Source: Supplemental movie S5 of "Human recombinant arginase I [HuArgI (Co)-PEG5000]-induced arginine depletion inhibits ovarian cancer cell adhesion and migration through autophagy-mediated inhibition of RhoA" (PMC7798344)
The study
The authors treat cultured human ovarian cancer cells with hArgI, a pegylated recombinant human arginase I that breaks down arginine in the medium, and study cell migration, adhesion and the signalling behind them.

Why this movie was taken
It is part of the experiments asking whether autophagy has any role in how arginine-depleted cells move. SKOV3 cells move randomly in medium with serum. Four panels, left to right according to the caption: untreated control; hArgI; rapamycin (an activator of autophagy); hArgI plus chloroquine (an inhibitor of autophagy). The panels carry no labels. Stated doses are hArgI 100 pM, rapamycin 0.5 µM and chloroquine 10 µM; for the similar hArgI experiment, treatment lasted 72 h before filming. Phase contrast, 20X objective, no fluorescent marker. One frame per minute for 2 h (120 frames). No clock or scale bar is visible.

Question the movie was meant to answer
How do the shape and random movement of SKOV3 cells compare across the four conditions over 2 h?

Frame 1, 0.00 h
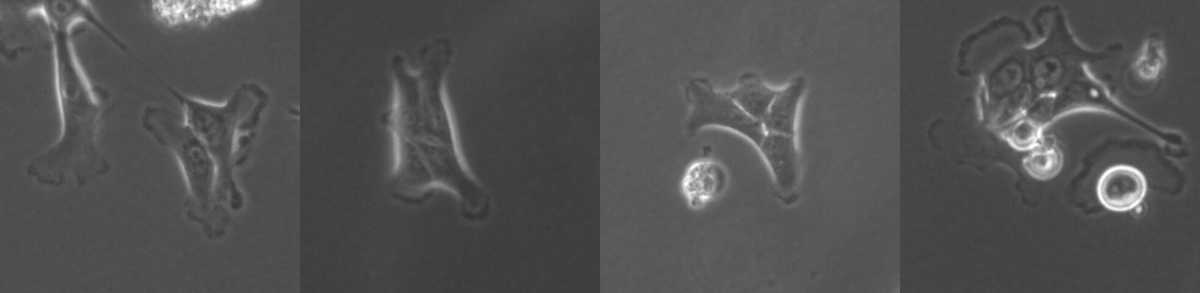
SKOV3 cells crawl by polymerising actin, under Rac and Arp2/3 control, to push out thin lamellipodia. They anchor these through integrin adhesions, then use RhoA-driven myosin to pull the body and rear forward. Arginine feeds protein synthesis and also signals sufficiency to mTORC1. In other cells, its loss lowers mTORC1 activity and induces autophagy. Rapamycin inhibits mTORC1 without removing arginine, whereas chloroquine blocks lysosomal degradation, the last step of autophagy. The comparison therefore asks whether autophagy contributes to the motility of starved cells; phase contrast shows the movement, not the autophagy.

The control cells are adherent and polarised: one extends a broad, fan-shaped lamella from a narrow body, and the cell just above it sends a thin, straight process to a neighbouring pair. The hArgI and rapamycin cells sit in small, compact clusters with smooth, bright, straight or inward-curving edges, probably contractile actin bundles strung between adhesive corners. The hArgI-plus-chloroquine cells are more varied: a spread group has wide, faint lamellae and a long tail, while rounded, refractile cells nearby are weakly attached, dividing or dying. One such body lies within a broad lamella, so it may still be spreading. With so few cells, these differences could be chance, and one frame cannot show speed.

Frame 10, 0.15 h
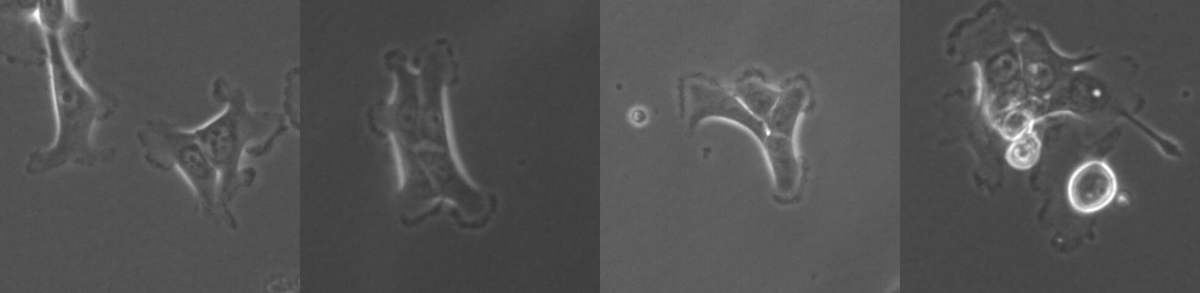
Actin-driven protrusion remodels cell edges in all four conditions within nine minutes, most clearly with hArgI plus chloroquine. There, the tailed cell pushes a thin fan from one smooth, concave edge beside its tail, then a second sheet from the opposite edge. The bright arcs fade where the sheets advance, probably because Rac-driven branched actin outcompetes local myosin tension and the edge flattens. The neighbouring refractile cell shifts with its moving lamella and becomes angular, drawing out a thin attachment, so it is adherent and motile.

Control cells also stay active. The thin process to the pair is lost within two minutes, and the nearer nucleus of the pair shifts away by about a third of its diameter as this happens, as expected if a taut process gave way. The pair then extends lamellae toward another neighbour. The hArgI and rapamycin clusters ruffle mainly at their corners, keep their arcs and barely move.

Correction: the rounded body outside the chloroquine group and the one beside the rapamycin cluster left within two minutes, so they were loose or barely attached.

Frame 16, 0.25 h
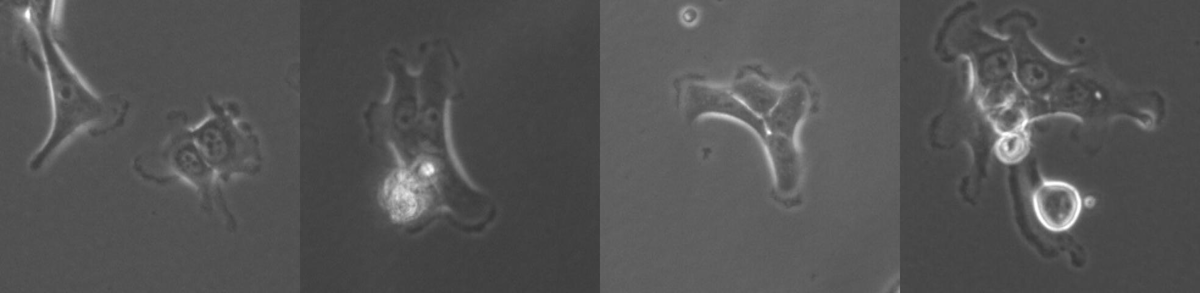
Control and hArgI-plus-chloroquine cells are changing polarity within minutes. The elongated control cell loses the fan at its lower end, which narrows to a point while a lamella grows from its side, as expected if adhesions release at one end and Rac-driven protrusion moves elsewhere. The neighbouring pair withdraws its outer lamella and compacts.

With hArgI plus chloroquine, the tailed cell widens around its tail until the tip lies within a spread lamella, so a former rear is becoming a protrusive front. The refractile cell's lamella lengthens on the side toward the group. Its still-round body shifts that way, quickly then more slowly, and draws out a taut, pointed attachment. Myosin probably pulls the body while adhesions resist. Its migration makes death or mitosis less likely, and weak spreading more likely.

The hArgI and rapamycin clusters still only ruffle. The granular clump over the hArgI cells appears within one minute, so it probably drifted in as dead-cell material.

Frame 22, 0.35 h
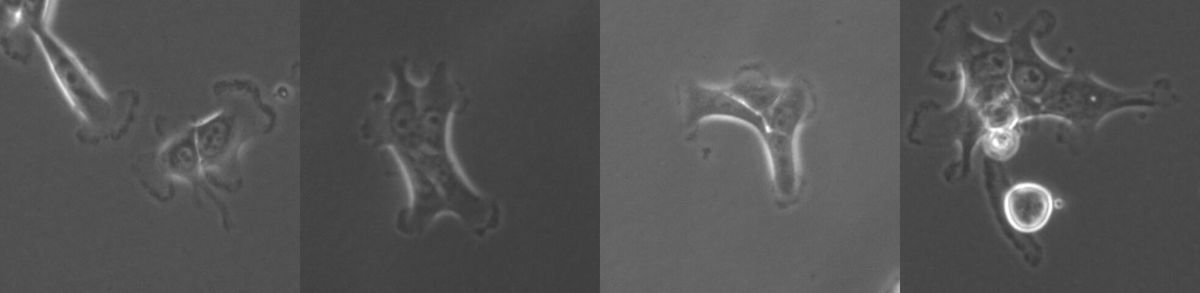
The elongated control cell completes its change of polarity by releasing its old end. The pointed end curls and snaps in within about two minutes, then merges into the body, as expected when adhesions fail under myosin tension. The cell becomes a spindle with one fan at the former side lamella. The compacted control pair re-extends a broad lamella.

With hArgI plus chloroquine, the refractile cell glides steadily sideways. Its long lamella leads and its body follows, resembling the crescent-shaped gliding of fish keratocytes. The pointed attachment is lost and the body rounds up, so this looks more like migration with weak body adhesion than spreading. In the neighbouring group, one lower lamella narrows to a process as a lobe widens beside it.

Correction: the tailed cell's apparent new front was temporary; its lamella has withdrawn, leaving a thin process again.

The hArgI clump drifts off, leaving intact, arc-bounded cells, which supports debris. Those cells and the rapamycin cluster still show little net movement.

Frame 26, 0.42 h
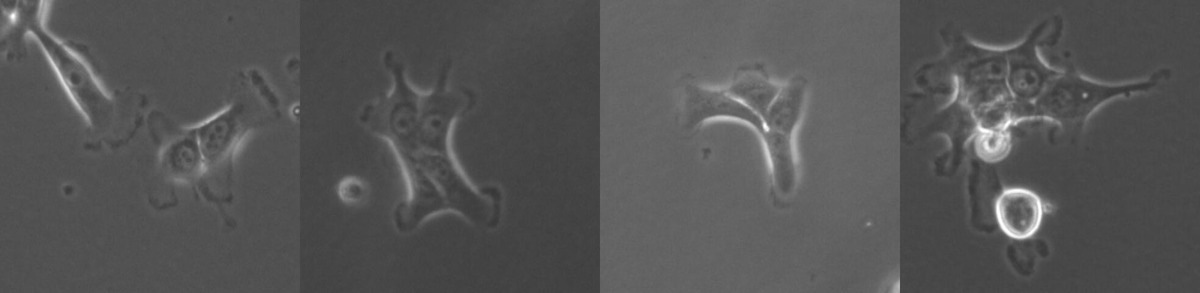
With hArgI plus chloroquine, the gliding cell splits its front. Its body moves onto the middle of the long lamella, leaving one sheet beside the body toward the group and another on the far side. The sheet toward the group broadens, while the far one shortens to a tip and then re-expands as a small fan. Probably actin assembles at two competing sites, with myosin pulling the body between them. This weakens the keratocyte comparison, since keratocytes usually keep a single stable front.

The nearby group keeps its arcs, and the upper one becomes smoother and more continuous, suggesting sustained contractility. It is not anchored in place, however: its nuclei have crept steadily away from the tail tip, by about two-thirds of a nuclear diameter since the start.

In controls, the pair's near lamella divides into two lobes. The upper approaches the elongated cell's fan, closing the gap almost to contact, but neither edge has clearly recoiled.

The hArgI corners sharpen slightly, while the rapamycin cluster mainly ruffles; neither shows clear net movement. Rounded bodies passing the hArgI cells and chloroquine group move far too fast to be crawling.

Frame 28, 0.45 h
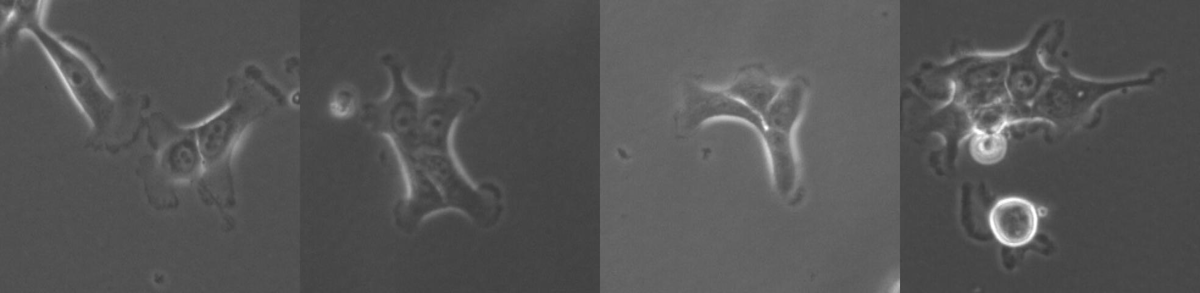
With hArgI plus chloroquine, the gliding cell resolves its split polarity partly by giving up one end of its lamella. The end nearest the group narrows to a point within a minute, then pulls back, consistent with local adhesions failing under tension. The sheet's outer edge still advances, while the body rounds again and shifts sideways and slightly toward the smaller far fan. That fan does not lengthen, so the cell is changing course without a clear new front.

The neighbouring group loses an upper corner within one minute, and the deep arc it supported becomes a nearly straight edge. Probably one anchor slipped and actomyosin tension straightened the margin. Small lobes also push out beneath the lower arc, so actin can protrude locally past a contractile edge.

In controls, the pair's lower lobe widens outward, while its upper lobe stays almost touching the elongated cell's fan without visible recoil. The hArgI and rapamycin clusters only ruffle at their tips.

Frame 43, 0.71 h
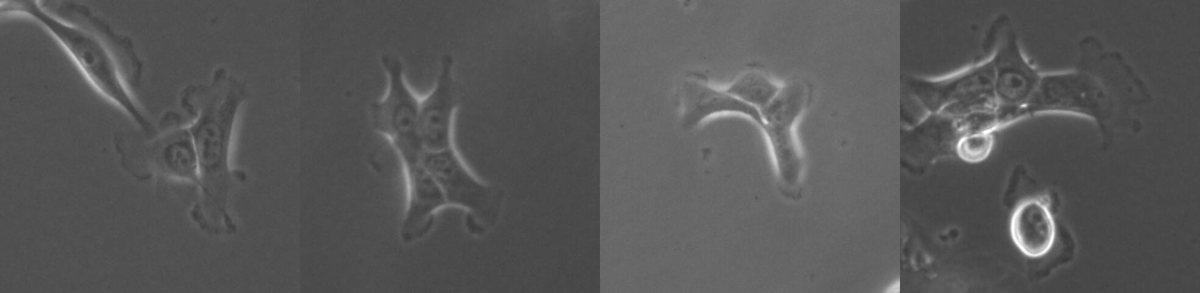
Contact may now be redirecting control cells. The elongated cell's fan meets the pair, then within about ten minutes collapses to a thin tip still touching it, while a lamella spreads along its side. Its nucleus shifts toward that lamella by most of a nuclear length and comes no nearer the pair. This fits contact inhibition of locomotion, in which contact suppresses Rac locally, but this cell also repolarised without contact earlier. The pair does not retreat: it keeps a lamella at the contact, withdraws its far fan and realigns along a smooth outer arc, probably under myosin tension.

With hArgI plus chloroquine, the gliding cell withdraws its old lamella between about 0.57 and 0.62 h. It forms sheets on two new sides, and its body shifts away from the old front and becomes oval, so the axis turns without one front winning. In the group, the tailed cell refills its tail with a broad fan that outlasts the earlier attempt, while its lower edge tightens into an arc. The group's nuclei keep drifting away from that fan, so it is crawling slowly as well as reshaping.

The hArgI and rapamycin clusters still ruffle at their corners without net movement, so restricted translocation need not mean inactive edges.

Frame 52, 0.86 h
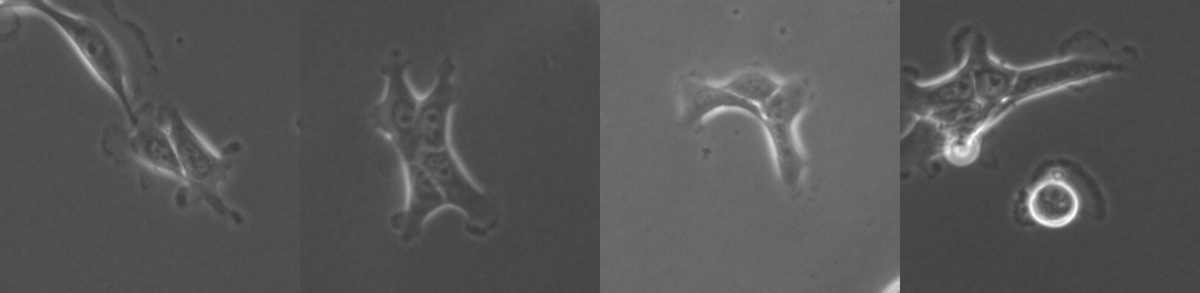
Loss of anchorage under contractile load reshapes the control pair, while the hArgI-plus-chloroquine group crawls and stretches one of its own cells. The control pair gives up its far upper corner, shortens and rotates, and its bodies shift toward the elongated cell. That cell's nucleus moves off slightly while its thin tip stays in contact, so the pair is either being towed through a cell-cell adhesion or crawling after it. The elongated cell also widens its side lamella. It still fits contact-driven repolarisation, but the pair's approach argues against simple mutual repulsion.

With hArgI plus chloroquine, the group's nuclei travel about two-thirds of a nuclear diameter away from the tailed cell's tip. That cell collapses its broad fan into a long tapered arm within about six minutes, and its curved lower edge straightens, as expected if it is pulled between the moving group and a held tip. Correction: that fan was temporary too. The gliding cell breaks up its sheet toward the group, and the other curves into a crescent around the body's upper, outer side. The body rounds and shifts toward the crescent, so one front now dominates.

The hArgI and rapamycin clusters still hold position, with only corner ruffling and a slow inward creep of the rapamycin arc.

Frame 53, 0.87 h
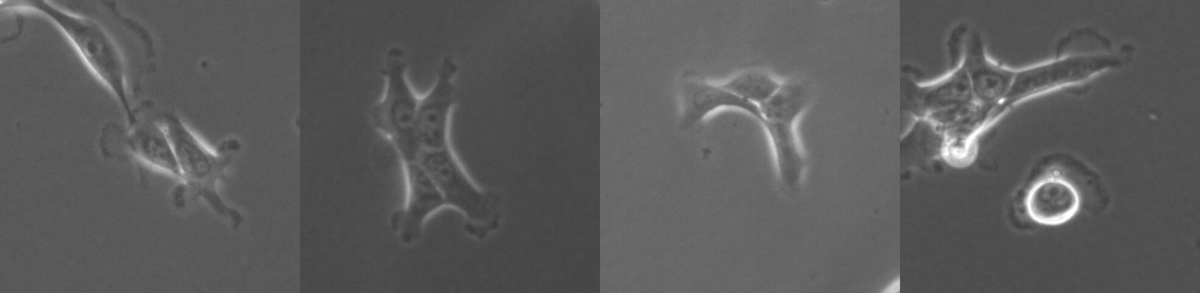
Little changes in one minute, and the gliding hArgI-plus-chloroquine cell keeps its upper, outer crescent as its main front. Its body loses its near-circular outline and becomes slightly oval, with a thicker bright margin opposite the crescent, while its centre hardly shifts. Myosin is probably deforming the thick cell body before it moves, although a slight tilt or change in height could look the same. The ragged sheet on the side toward the group persists, so the second protrusive site is weakened but not gone.

In the group, the tailed cell's lower edge bows slightly inward again, as expected for an actomyosin bundle held between two anchors. The straightening I described was therefore not lasting. The refractile body at the group's lower corner stays where that edge ends; it is attached there, but whether it is a living rounded cell is unclear.

Control, hArgI and rapamycin cells show only small edge changes.

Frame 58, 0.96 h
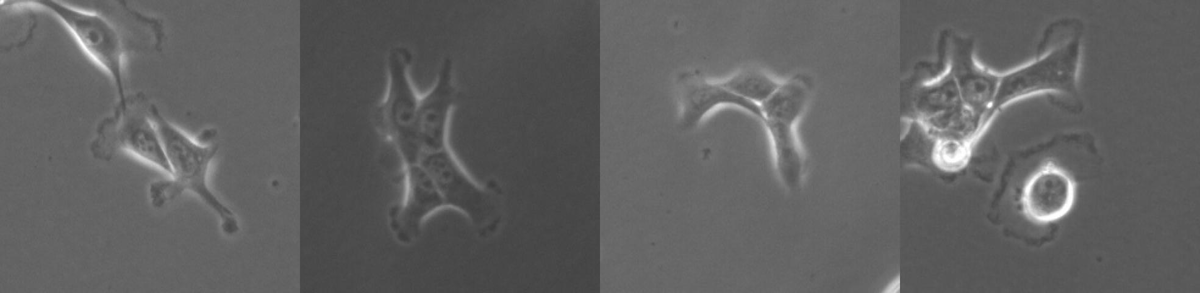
With hArgI plus chloroquine, the gliding cell re-expands the sheet toward the group, which spreads down and beneath the body while the outer end of the crescent draws back. Both sheets now join into a broad lamella around most of the body, which moves only slowly. Actin assembly probably renews where adhesions hold, but forces pulling in several directions give little displacement. My reading that one front had come to dominate was premature. Its edge now nearly meets small lamellae beside the group's refractile corner body, with no visible recoil.

The tailed cell withdraws its tapered tip within about four minutes, ending in a blunt edge with a fan at its upper corner. The group is still crawling the other way, by about a third of a nuclear diameter in five minutes, so the tip adhesion probably failed under that pull and myosin then shortened the arm.

In controls, the pair's lower arm thins to a stalk with a knobbed end, probably still attached, as a small lobe opens beside it. The elongated cell keeps its contact tip and shifts its side lamella outward.

The hArgI and rapamycin clusters remain in place, but the rapamycin arc has crept inward, and the arm above it has lost about a third of its width since the start.

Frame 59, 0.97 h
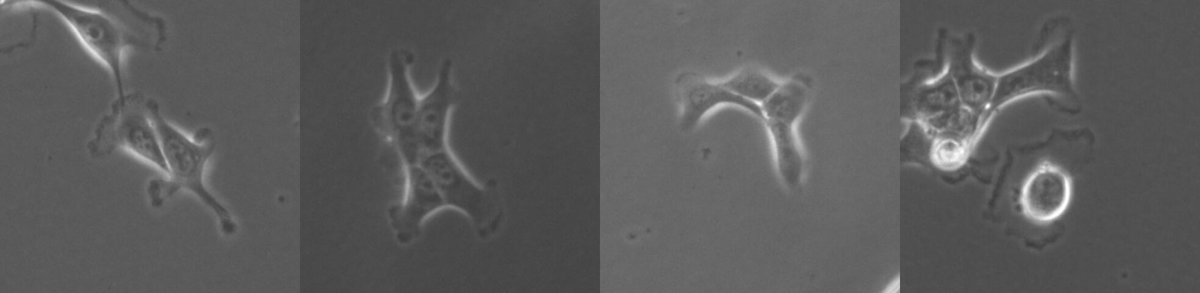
The gliding hArgI-plus-chloroquine cell advances part of its broad lamella while its body barely follows, so actin assembly is moving the thin edge faster than myosin moves the cell. The lamella's upper margin pushes a little closer to the tailed cell's contractile arc. Its edge facing the group straightens without clearly advancing. The body shifts slightly sideways at about the same rate as the group's nuclei, which are themselves still crawling that way, so the two cells' spacing hardly changes. One minute cannot show whether this is a new front.

Beside the group's refractile corner body, a small lobe widens, probably from an attached cell spreading beneath or next to it. It and the gliding cell's edge remain close without visible recoil, so contact inhibition is not evident. The tailed cell keeps its inward arc and blunt edge, consistent with sustained tension between its anchors.

Control, hArgI and rapamycin cells are essentially unchanged, including the control contact tip and knob-ended stalk.

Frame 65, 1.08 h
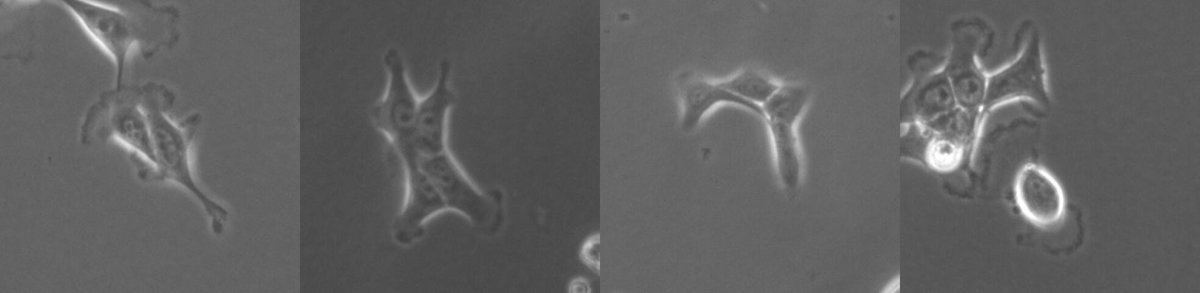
With hArgI plus chloroquine, the gliding cell becomes stretched between two opposed fronts. Its upper, outer lamella fades back mostly by 1.06 h, while the sheet toward the group advances to the tailed cell's arc and a separate fan grows on the lower, outer side. The body lengthens into an oval along that axis but moves little, as expected if adhesions at both ends resist myosin's pull. Neither contacting edge clearly recoils.

The tailed cell's arm shortens toward the group, probably under contraction, while a neighbour spreads a rounded lamella from the group's top. Correction: the arc's lower end now separates from the refractile body and ends at a small foot beside it, so that body was probably not the anchor.

The control pair draws in most of its lower side lobe and widens a fan around the elongated cell's contact tip, and its nuclei advance by about half a nuclear diameter toward that cell. Contact therefore does not suppress the pair's front, although the elongated cell itself still does not advance on the pair. The pair's stalk changes from a knob to a small splayed end, probably local ruffling at an attached rear.

The hArgI and rapamycin clusters remain in place.

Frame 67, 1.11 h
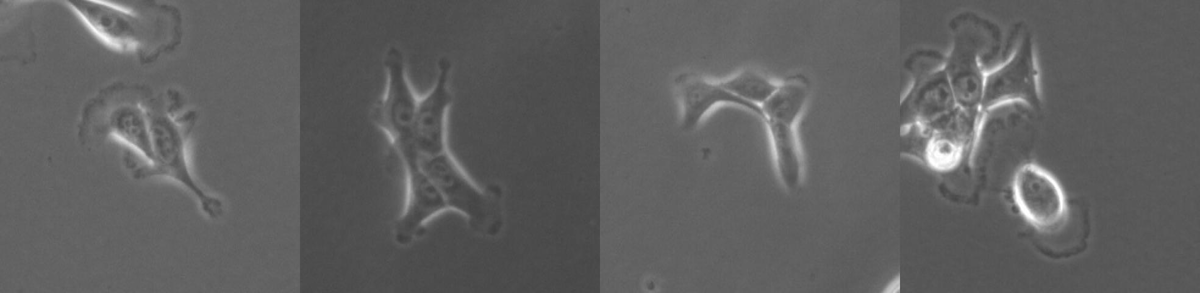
The elongated control cell breaks its contact with the pair, and its thin tip snaps into the body within one minute. The near edge becomes thick and bright, while its side lamella stays spread. Such fast recoil points to stored myosin tension released when a cell-cell or substrate adhesion failed.

The pair does not spring back. Its nuclei keep advancing at the same pace after the link is lost, so the pair is probably crawling rather than being towed. Most of its fan stays at the former contact, though the part beside it shrinks to a small ruffling lobe. Its rear stalk shortens, as expected if the rear is being pulled in behind that fan.

With hArgI plus chloroquine, the gliding cell's outer fan extends slightly, but its body barely moves. The tailed cell's arm shortens further, and the small lamella beneath the refractile corner body widens.

The hArgI and rapamycin clusters hold position.

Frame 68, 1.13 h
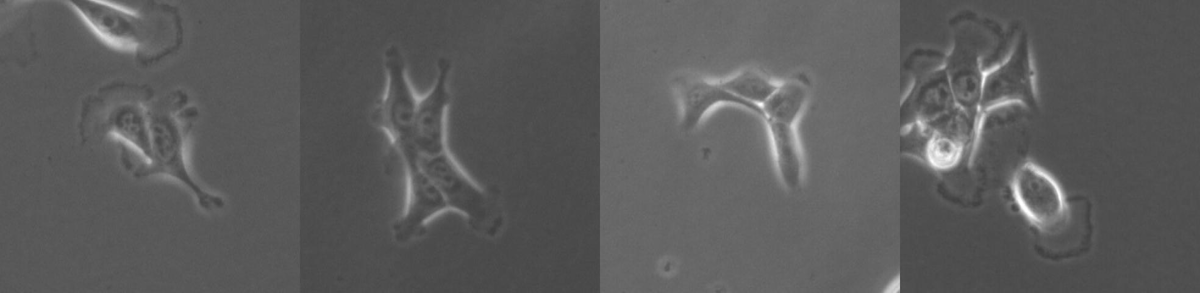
The rapamycin cluster remodels the edge of a single corner while its contractile frame stays put. The thin ruffle along its upper, outer corner shrinks within a minute to a small dark fold at the tip, probably as membrane and actin fold back. Its arcs and cell-cell borders keep their shape, consistent with sustained tension between fixed anchors. The hArgI cluster likewise loses much of the small ruffle on its lower, outer corner without moving, so local actin activity still yields no translocation.

In controls, the pair's rear stalk changes from a knob to a small splayed end. This shape keeps alternating, so it probably reflects local ruffling at the tip, while the stalk stays short.

With hArgI plus chloroquine, the gliding cell's outer fan edges out slightly and its body hardly moves, while the tailed cell's blunt arm shortens a little more.

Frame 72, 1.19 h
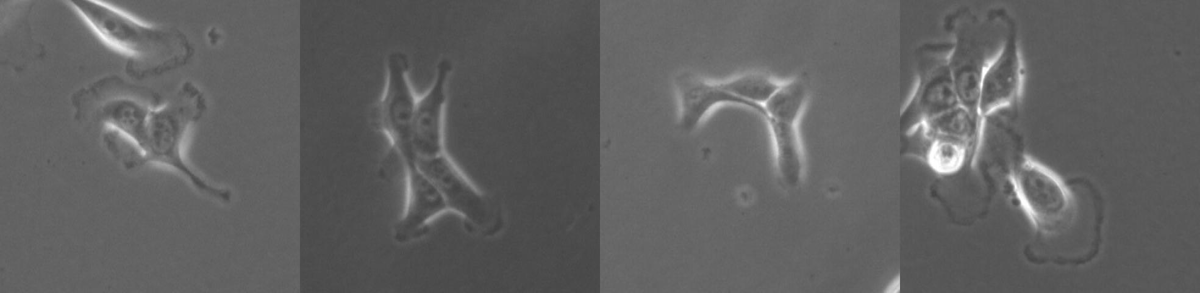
With hArgI plus chloroquine, the gliding cell keeps spreading along its two-front axis rather than travelling. Its outer fan advances outward over about four minutes, while its nucleus hardly moves relative to the group. The bright rim opens at the body's group-facing end, so the thick body probably flattens into the sheet there. That sheet narrows as its outer margin draws in beneath the tailed cell's arc by 1.19 h, hinting that protrusion is shifting to the outer side. Meanwhile the tailed cell's arm contracts steadily and its arc shortens, consistent with myosin reeling in an arm whose outer anchor slips, and the lamella under the refractile corner body widens.

In controls, the elongated cell's lamella extends back toward the pair, nearly touching its fan. After detachment it has therefore not turned away, further weakening contact inhibition. The pair's small ruffling lobe reopens as a fan opposite the thinning rear stalk.

The hArgI cluster spreads one lower corner slightly; neither it nor the rapamycin cluster translocates.

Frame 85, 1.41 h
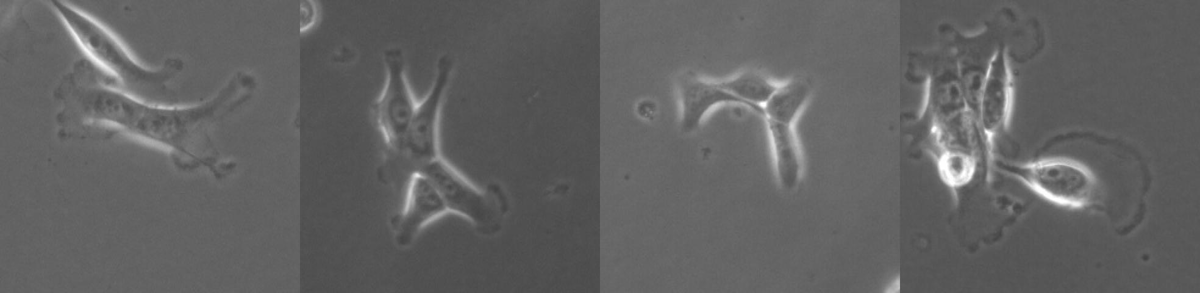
With hArgI plus chloroquine, the gliding cell finally resolves its two fronts into a front-rear axis. Its group-facing sheet collapses to a thin dark stalk by about 1.31 h, while the outer fan spreads into a broad crescent. The body moves little until about 1.38 h. By 1.41 h the fan's lower foot and the body's lower edge have released, and the body swings round and shifts outward as a bright, narrow oval. Probably myosin tension built against rear adhesions until some failed; the stalk still touches the group. The tailed cell finishes reeling in its arm and becomes a compact spindle, as lamellae spread above the group.

In controls, the elongated cell's fan meets the pair and again shrinks to a tip by 1.26 h. This repeat supports local suppression of protrusion. It is not repulsion, however, because the two bodies draw closer by most of a nuclear length and the cells stay apposed. The pair elongates, extending a new arm as its rear stalk shortens and splays.

The hArgI cluster opens a bright cleft above its lower cell, probably by contraction, without translocating. The rapamycin cluster is unchanged.

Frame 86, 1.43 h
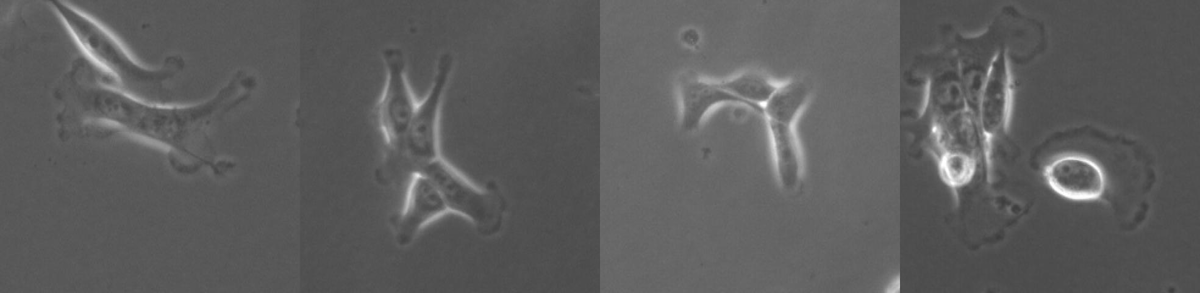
With hArgI plus chloroquine, the gliding cell releases its rear. The stalk joining it to the group disappears within one minute, leaving only a small bright knob on the body's trailing end. The body shortens mainly from the rear into a rounder oval, and its nucleus shifts outward, away from the group. This supports the idea that myosin tension was held by the stalk's adhesion. Once that failed, the cortex could pull the thick body together, giving it a nearly complete bright rim.

The crescent stays spread and its outer edge barely advances, so this step is mostly retraction of the rear toward an anchored front. Its upper flank now curves back beside the knob, so some spreading continues near the old rear. The tailed cell's spindle and thin lower tail show no clear recoil, so the stalk probably carried little of their tension or was anchored mainly to the substrate.

Control, hArgI and rapamycin cells show only minor edge ruffling over this minute.

